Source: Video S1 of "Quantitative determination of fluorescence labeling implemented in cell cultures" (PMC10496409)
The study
The authors develop a way to measure what fraction of a target molecule carries a fluorescent dye, using two labelling reactions in sequence. Their test case is the membrane receptor TrkA carrying a short S6 tag, to which the enzyme Sfp covalently attaches a dye supplied as a coenzyme A conjugate.

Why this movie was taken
It is a live imaging example under one chosen set of labelling conditions (100 nM CoA-Atto 565, Sfp, 10 mM MgCl2, 20 min; the text gives 10 µM Sfp, the caption 10 mM). Human SH-SY5Y cells transfected with S6-TrkA were washed and imaged alive by TIRF, which shows the basal membrane near the glass. Single greyscale panel: bright signal is Atto 565, on tagged receptors or stuck non-specifically to glass or cells. Non-transfected cells may surround the transfected one. 100 frames, typically 56 ms apart (40 ms exposure), so about 5.5 s. Scale bar 5 µm according to the caption.

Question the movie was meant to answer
With this labelling, can individual receptors be distinguished on the living cell membrane, and how do they behave over time?

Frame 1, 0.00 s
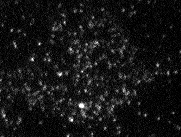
TrkA is the nerve growth factor receptor, a tyrosine kinase that crosses the plasma membrane once. In other work, it diffuses in the membrane as monomers and small oligomers; NGF binding stabilises active dimers, slows them and promotes their internalisation into signalling endosomes. No NGF is mentioned here, so these receptors are probably near their resting state. Sfp links the phosphopantetheine-Atto 565 arm of the CoA conjugate to a serine in the S6 tag, and because neither enzyme nor CoA-dye should readily cross the membrane, mainly surface receptors should be labelled. The movie tests whether those receptors can be told apart and how they move.

The basal membrane of what is probably the transfected cell carries a dense population of labelled TrkA, seen as many dim spots crowded across the central area. Many are separable, but some merge into hazy patches, where receptors may lie close together or diffuse far enough within the 40 ms exposure to smear. Spots are sparser toward the periphery, and some there may be dye stuck to glass or to untransfected neighbours. One spot near the lower centre far outshines the rest: a receptor cluster, a loaded vesicle or a dye aggregate. Mobility and bleaching should help separate these possibilities.

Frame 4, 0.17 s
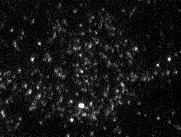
Two populations now separate by mobility. Across the cell's basal membrane, most labelled TrkA rearranges from one exposure to the next, so few central spots can be followed with confidence over 0.17 s. This fits lateral diffusion: in other cells, TrkA moving at a few tenths of a µm²/s would shift roughly 0.2-0.3 µm per frame, enough to blur and swap places in a crowd. The bright patch left of centre loosens into several dimmer spots, so it was probably receptors passing close together rather than a stable cluster.

By contrast, many isolated peripheral spots stay fixed, probably dye stuck to glass, though anchored receptors could look the same. The very bright spot is equally still and steady, which argues against a freely diffusing cluster but not against a docked vesicle or an aggregate. One spot outside the dense area brightens within a frame and then holds its place, perhaps dye landing on glass or recovering from a dark state.

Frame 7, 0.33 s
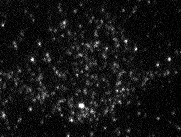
Within the cell's footprint, labelled TrkA now looks like a mix of behaviours: most receptors keep diffusing, but a minority hold their position over all four exposures. One such spot in the lower right of the dense area stays put while its neighbours rearrange. These may be receptors briefly trapped by the membrane skeleton or in nascent endocytic sites, though dye on the glass beneath the cell would look alike. Another fixed spot near the centre stays bright for two exposures, then fades in place, which suggests photobleaching or blinking more than diffusion away.

Outside the dense area, one spot at the far upper left vanishes between exposures and another appears nearby and stays, consistent with single dyes bleaching, detaching, landing or recovering. On the right, a narrow band of shifting signal extends outward, probably mobile receptors in a thin cell process. The brightest spot is unchanged.

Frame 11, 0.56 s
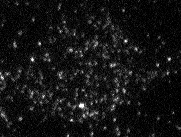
Most labelled TrkA on the basal membrane keeps diffusing, but it now does so past receptors that stay put. Right of the cell's centre, a spot that has been faintly detectable at one point since the start brightens, sharpens and holds its place, and in the last exposure a second spot appears beside it to make a close pair. The simplest reading is an anchored receptor or fixed dye with a mobile receptor passing by, although two receptors sharing a small confinement zone could look the same. Such a pair is not evidence of a TrkA dimer, whose subunits would be far too close to resolve.

The fixed spot in the lower right of the dense area persists, though its brightness varies. A fixed spot at the far upper left drops to roughly half its brightness in one exposure and then stays at the lower level, as expected if one of two overlapping dyes bleaches, goes dark or moves away. Another on the left dims and recovers in place, which favours blinking over movement. The brightest spot remains fixed, and the process on the right still carries shifting signal.

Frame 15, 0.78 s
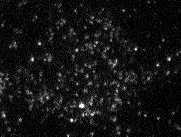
Labelled TrkA continues to diffuse across the basal membrane, and the site right of the cell's centre looks like one stationary spot repeatedly joined by moving receptors. The pair there gives way to one compact spot, then an elongated one, then a brief bright peak, and finally a smear about two spots wide, yet signal stays at the original point in every exposure. The changing shape therefore need not mean that receptors are jostling in a confinement zone: an anchored receptor, or dye fixed beneath the cell, would look like this whenever a mobile neighbour overlapped it.

At the upper right of the dense area, a bright spot fades to the local background over two exposures, consistent with bleaching, blinking or departure. A neighbour just outside it dims and then recovers without moving, as a fixed, blinking dye would. At the lower left, a narrow streak breaks up into separate spots, probably receptors redistributing along a thin process. The brightest spot remains fixed.

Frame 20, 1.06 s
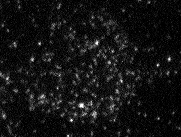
Labelled TrkA keeps diffusing across the basal membrane, and mobile receptors briefly pile onto ones that do not move. In the upper centre of the cell, scattered dim spots give way to a brighter, elongated patch, which then becomes one compact bright spot. That spot sits exactly where a dimmer one has been since the first exposure, so one or more passing receptors probably overlapped an anchored receptor or fixed dye. A single bright exposure cannot establish clustering or dimerisation.

Right of the cell's centre, the stationary spot dims in place as its surroundings loosen into haze, and a different compact spot appears about 0.9 µm away in the last exposure. The distance suggests a separate receptor rather than a shift of the first one.

At the lower left, a narrow streak reappears along roughly the same line, supporting receptors moving within a thin process. At the upper right edge, a fixed spot holds steady, then dims in place in the last exposure, probably blinking. The brightest spot remains immobile.

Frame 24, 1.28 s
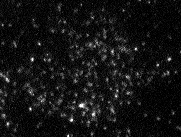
The gathering of TrkA in the upper centre proves short-lived. The compact bright spot survives one more exposure, stretches into a pair of lobes, then breaks into a dim, wider patch. Over roughly 0.2 s the signal at its centre falls back to about the level it had before the gathering, as expected if passing receptors leave while the stationary spot beneath them stays. The compact spot that appeared right of centre disappears sooner, within one exposure, so bleaching or a dark state is as likely there as departure.

A minority stays put amid this turnover. The fixed spot in the lower right of the dense area holds its place while neighbouring signal shifts beside it, and another in the upper right keeps its position through all five exposures. Anchored receptors or dye beneath the cell could explain both. The dimmed spot at the upper right edge returns at the same place, strengthening the case that it blinks. The brightest spot remains anchored.

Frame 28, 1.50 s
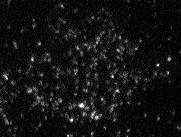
Labelled TrkA keeps mixing across the basal membrane, with mobile receptors meeting and leaving stationary ones. Just right of and below the brightest spot, a compact spot widens, splits into two lobes, condenses and splits again. One lobe stays close to the original point each time and the other lies to one side, so receptors probably come and go beside one that is anchored or held in a very small area, rather than a rigid cluster changing shape. Right of centre, a hazy patch sits for two exposures and then becomes a compact bright spot, as if a receptor slowed or several briefly met.

In the lower right of the dense area, neighbouring signal stretches and shifts by about a spot width, but the fixed spot is still at its place and brightens again by the end. An anchored receptor or dye beneath the cell, with passers-by, still fits.

Two fixed spots go dark: one in the upper right of the cell and one at the far upper left, which falls from steady signal to background between the last two exposures, as a single bleaching or detaching dye would. Receptors again line up along the thin process at the lower left, while the brightest spot stays immobile.

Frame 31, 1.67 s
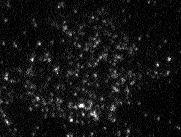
Labelled TrkA keeps diffusing, and in the upper centre of the cell several receptors briefly fall into line. A hazy patch there draws out into a slanting string of spots that keeps roughly the same course for two exposures. Part of the string runs through a spot that has been there since the start, so some of the line may be stationary receptors or dye with others passing between. A membrane fold or cortical actin boundary could also guide them, but in such a crowd a chance alignment is just as plausible. Just above it, signal changes from a streak to a compact spot and then to a looser patch around the upper-centre fixed spot noted before.

The bright spot right of centre is gone one exposure later, so its dye could have bleached or gone dark, or the receptor may have moved off. Below it, the fixed spot of the lower right shines brightly for three exposures and then smears, while a second spot comes into view close beside it. The group below and to the right of the brightest spot still reshapes around the same point. The brightest spot remains fixed.

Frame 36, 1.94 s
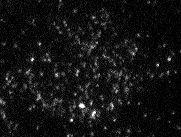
The upper-centre alignment of TrkA does not last. The slanting string sharpens for one more exposure, then shortens and breaks into separate spots over roughly 0.1 to 0.15 s. That favours a chance alignment or brief guidance along a boundary over receptors held along a stable structure.

By contrast, the bright group below and to the right of the brightest spot passes from a patch to a compact peak, splits, and ends elongated, while signal at its centre never leaves. Some signal has been detectable there since the first exposure, so at least one receptor or dye is held in place, probably joined by mobile receptors. The peak wanders slightly, which leaves room for a membrane-skeleton corral or an endocytic site as well as for two neighbouring fixed dyes. Near the cell's lower right edge, a spot that was already present brightens for about 0.2 s and dims again without leaving, as expected when a passing receptor overlaps a stationary one.

Receptors again form a narrow line at the lower left, then become patchy, while spots in the process on the right redistribute along its length. The brightest spot stays immobile, as does a smaller one just below and to its left.

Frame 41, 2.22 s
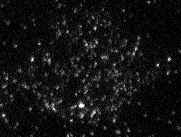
Labelled TrkA keeps diffusing around sites that never empty. The group below and to the right of the brightest spot stays compact for one exposure, then dims and splits, condenses, fades to a haze and ends elongated again. Its brightness swings by nearly a factor of two but stays well above its surroundings, as expected if mobile receptors enter and leave around one that is anchored or confined, although blinking and crowding would add to the swings. Directly below the brightest spot, a second peak builds, stretches and then contracts within about 0.15 s. A spot has been near that point since early in the movie, so this is probably another passer-by overlapping a stationary neighbour.

In the lower right of the dense area, haze spreads around the fixed spot without displacing it. At the cell's upper right edge, the fixed spot that blinks is joined by others in a narrow line over the last two exposures, perhaps receptors along a membrane edge or fold. On the left, the three-spot group varies in brightness, but each spot keeps its position, as separately anchored receptors or fixed dyes would. The brightest spot remains fixed.

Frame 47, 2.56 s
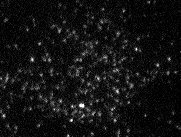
Mobile TrkA leaves the site below and to the right of the brightest spot, but the stationary signal stays. The group there condenses into a bright peak, splits within one exposure, shifts its brightness between the parts, and ends as separate dim spots, one of them still at the original point. The halving of signal fits passing receptors moving on, or a bleached dye, from around an anchored or confined receptor. A stable cluster or completed internalisation would not behave this way.

The line at the cell's upper right dissolves within about 0.1 s, but the fixed spot within it stays at the same place, dimming and recovering. Mobile receptors had probably lined up briefly beside an anchored receptor or fixed dye. Signal also traces the slanting lower margin leading into the right-hand process over several exposures, which supports receptors diffusing along a real membrane edge. The three spots on the left keep their positions. The brightest spot does not move.

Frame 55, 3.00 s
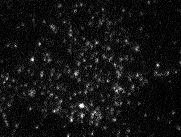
Labelled TrkA keeps mixing across the basal membrane and regroups around the same points. Below and to the right of the brightest spot, receptors form a slanting chain, break into separate spots, then build a brighter patch that broadens by the end. The stationary signal there persists through all of this, so the recurrence needs only an anchored or tightly confined receptor and passing neighbours; slowing of those neighbours by the local membrane is possible but not required. In the lower right of the dense area, bright signal likewise leaves the fixed spot in one exposure and a brighter patch re-forms over it about 0.3 s later.

Beyond the cell's right side, an isolated bright spot vanishes at the start of the interval, at about 2.6 s, and stays dark, so its dye probably bleached or detached. The single-step loss is what one dye molecule would give. The spot at the cell's upper right edge instead dims and returns, as before. Receptors again line up along the right-hand and lower-left processes, supporting movement within narrow membrane extensions. The brightest spot stays fixed.

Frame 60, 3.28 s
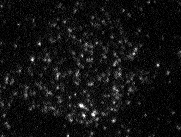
Labelled TrkA keeps diffusing, while signal builds again below and to the right of the brightest spot. The broad patch there draws into a slanting streak, becomes compact within about 0.1 s, and stays bright but changes shape over the last three exposures. Directly below the brightest spot, a second compact spot also stays bright, close to the point where one has been seen before. These returns to the same points fit receptors anchored or held in very small areas and joined by passers-by. Cortical actin or a nascent endocytic site could hold them, although nothing here identifies either and no uptake is evident.

The three-spot group on the left keeps its triangular arrangement. Receptors wandering in a shared confinement zone should change relative positions, so fixed dyes or separately anchored receptors remain the best reading. A small spot above and to the left of the brightest also recurs in place while its brightness varies.

The line in the right-hand process breaks up until one main spot remains, whereas receptors at the cell's upper right spread out and then form a short slanting chain again, one end of which is the fixed spot at the edge.

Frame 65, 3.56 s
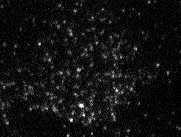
Mobile TrkA disperses again from the site below and to the right of the brightest spot. Its compact peak opens into two lobes within one exposure, draws into a slanting streak, and ends as a looser, dimmer patch centred on the signal that remains there. This second cycle argues against a maturing cluster or uptake and fits receptors coming and going around an anchored or tightly confined one.

Receptors also briefly trace the lower-left margin as a nearly continuous slanting line, then break into patches there, probably because the curved or folded membrane edge channels their diffusion. Along this margin, one spot brightens early and holds its place for five exposures, as an anchored receptor or fixed dye would. The far lower-left process again smears into a thin streak before resolving into spots.

Left of the dense area, a bright isolated spot that had been steady since the start drops to background at about 3.5 s, within two exposures. So abrupt a loss after constant brightness is what a single dye gives when it bleaches, goes dark or detaches. The three-spot group and the brightest spot keep their positions.

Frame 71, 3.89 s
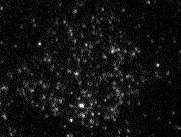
Labelled TrkA keeps diffusing, but near the cell's centre, well above the brightest spot, one or two receptors seem to move unusually slowly. A pair of spots there dims, sharpens into a short streak, then shrinks to a compact spot, all within about two spot widths over 0.33 s. Signal has been present near that point since the start, yet its peak wanders more than that of an isolated fixed spot, by about 0.1 to 0.2 µm. A receptor held in a small zone would do this, and so would a fixed one overlapped by slow neighbours; neither requires a dimer.

In the lower right of the dense area, a peak stays in place for four exposures, broadens, then opens abruptly into a curved chain. The extra receptor or dye has gone, but the fixed spot beneath returns to its usual brightness and stays. Toward the cell's upper right, a haze condenses into a bright patch over the last two exposures, too recently to call a cluster.

The line along the lower-left margin breaks up after one more exposure, so alignment there remains brief. The three-spot group and the brightest spot stay anchored.

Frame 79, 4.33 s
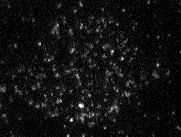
Labelled TrkA keeps mixing across the basal membrane, and part of last interval's gathering at the cell's upper right turns out to be a fixed spot. The bright patch there shrinks to a compact spot within one exposure, dims, then returns and holds exactly the same place to the end. Mobile receptors had probably passed around a newly anchored receptor or a newly visible fixed dye, so I now doubt that the receptors were clustering. At the nearby upper right edge, the blinking fixed spot goes fully dark for about 0.28 s and comes back at the same point in the last exposure.

Near the cell's centre, the slow signal dims and draws out into a short streak, yet stays within about one spot width. It has rarely left that point during the movie, strengthening the case that one or two receptors are held there.

Below the brightest spot, the stationary spot doubles towards a sharp peak for two exposures and then blurs into a broad band, as a brief encounter would. The patch near the lower right edge also gathers again. In the right-hand process, receptors string out along its length, then bunch into a patch beneath its fixed spot. The brightest spot stays anchored.

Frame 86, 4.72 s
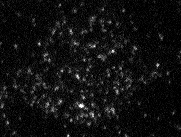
Labelled TrkA keeps diffusing, and local retention near the cell's centre still looks plausible. The slow signal there stretches into a slanting streak, dims, then condenses into a bright compact spot close to where it began. One or two receptors exploring a small, perhaps elongated, confinement zone would behave like this, although the dim phase leaves room for a new receptor having replaced the first.

Below and to the right of the brightest spot, receptors gather from a broad band into a peak that persists through the last four exposures, at the point where signal has persisted throughout. An anchored or tightly confined receptor joined by others remains the simplest account. The lower-right patch loosens, then partly re-forms.

The three-spot group on the left seems to shift from a row to an upright cluster and then a triangle, but only because its upper spot brightens and the others fluctuate; each of the three keeps its position. Just above it, an isolated fixed spot dims for one exposure and recovers in place, probably blinking. The brightest spot stays anchored.

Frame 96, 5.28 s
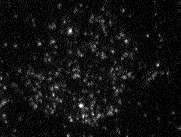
Labelled TrkA keeps diffusing, while the slow signal near the cell's centre fades and then comes back. Its compact spot draws into a slanting streak, loosens into a dim chain within about 0.2 s, stays faint, and brightens again as a hazy patch in the last two exposures. A receptor may have left and been replaced, or a dye may have gone dark and recovered; either way the site itself keeps attracting signal.

Below and to the right of the brightest spot, receptors converge into a sharp peak at the familiar point, then spread into scattered spots within about 0.2 s. In the lower right, the fixed spot drops near background for two exposures and returns at the same place, as a blinking dye would. At the cell's upper left, one spot holds its place and brightens, probably an anchored receptor or fixed dye joined by passing receptors. The three-spot group stays put.

Receptors still fill the footprint, although its signal is about a sixth lower than at the start, probably through bleaching. The brightest spot has also dimmed gradually without a single-step loss, which favours a multi-dye aggregate or docked vesicle over one dye, though its peak is clipped in the recording.

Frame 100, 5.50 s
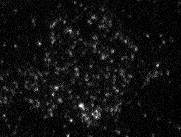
Labelled TrkA is still diffusing when the movie ends, and the site near the cell's centre is still occupied. Its hazy patch tightens into two stacked spots, stretches into a streak, condenses and ends as a short pair. The signal moves within roughly a micrometre and is not a single fixed dye; one confined receptor, returning receptors or slow neighbours could all produce it.

Below and to the right of the brightest spot, a sharp peak appears beside the persistent signal and spreads into a band within one exposure, then receptors regroup into a bright patch, as they have done around this point before. The bright spot at the cell's upper left splits into two lobes and dims sharply to about its earlier level, as expected if a passing receptor leaves an anchored one, or if a dye bleaches.

The brightest spot remains anchored. Overall, many stationary spots in the living membrane can be followed one by one, but crowding prevents secure identification of most mobile receptors over time, and neither dimerisation nor internalisation can be shown.

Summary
TrkA crosses the plasma membrane once, and Sfp couples Atto 565 to its S6 tag, so the dye should report mainly surface receptors. From 0 to 5.5 s, two populations share the basal membrane. Mobile receptors rearrange between almost all exposures; the loss of spatial correlation suggests roughly 0.3 µm²/s in the cell's centre and somewhat faster movement in its left lobe. A second population stays put, beneath the cell as well as outside it, and mobile receptors repeatedly brighten, stretch or split these spots as they pass. The footprint stays populated, with about a sixth of its signal lost, probably to bleaching.

Isolated spots beyond the right side (about 2.6 s) and left of the cell (about 3.5 s) vanish abruptly, as single dyes do when they bleach or detach. The spot at the upper right edge goes dark for about 0.28 s near 4.2 s and returns in place, as in blinking. The brightest spot never moves and dims gradually by about a quarter (its peak is clipped), so an aggregate or docked vesicle is likely. No internalisation is identifiable.

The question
Partly. Many spots can be distinguished within single exposures, and stationary ones can be followed for seconds, including many inside the dense area. Most mobile spots cannot be linked securely between exposures, because receptors are crowded and move far enough to exchange places. A separable spot is not proven to be one receptor: single-step losses support single dyes only for some fixed spots. Dye stuck to the glass is part of the picture; related work with these tags also saw adsorbed dots around labelled cells (PMC7426934). Fixed spots are about 2.5 to 3 times denser within the cell outline than outside it. If dye sticks equally under the cell, most of those inside belong to the cell, but only an untransfected control could settle this. The labelled fraction is not measured by this movie.

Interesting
Why do so many spots inside the footprint stay still? They could be anchored TrkA, non-specific label on the cell, or dye on glass. In other cells TrkA alternates between mobile and immobile phases, and signalling proteins are recruited during the immobile phase (reviewed in PMC8708879). Confidence that many are cell-associated is moderate; that they are immobile receptors, low to moderate. Untransfected cells and a tag mutant that cannot be labelled, imaged in the same way, would test it.

Signal persists almost throughout near the cell's centre, directly below the brightest spot, and below and to its right, and its peak wanders more than that of an isolated fixed spot but far less than free diffusion would allow. Tight confinement by cortical actin, an endocytic site, or fixed spots overlapped by passers-by could explain this. Confidence in retention is moderate, in any cause low. Sparser labelling with tracking, actin and clathrin markers and mild actin disruption would help.

Receptors form short lines at the upper right (2.22 s), along the lower-left margin (3.56 s) and in the thin processes. Membrane edges may channel diffusion, or bring more membrane into the TIRF field. I am fairly confident for the processes and unsure for the upper right, where the line includes a fixed spot. A membrane dye imaged alongside TrkA would separate membrane geometry from receptor enrichment.

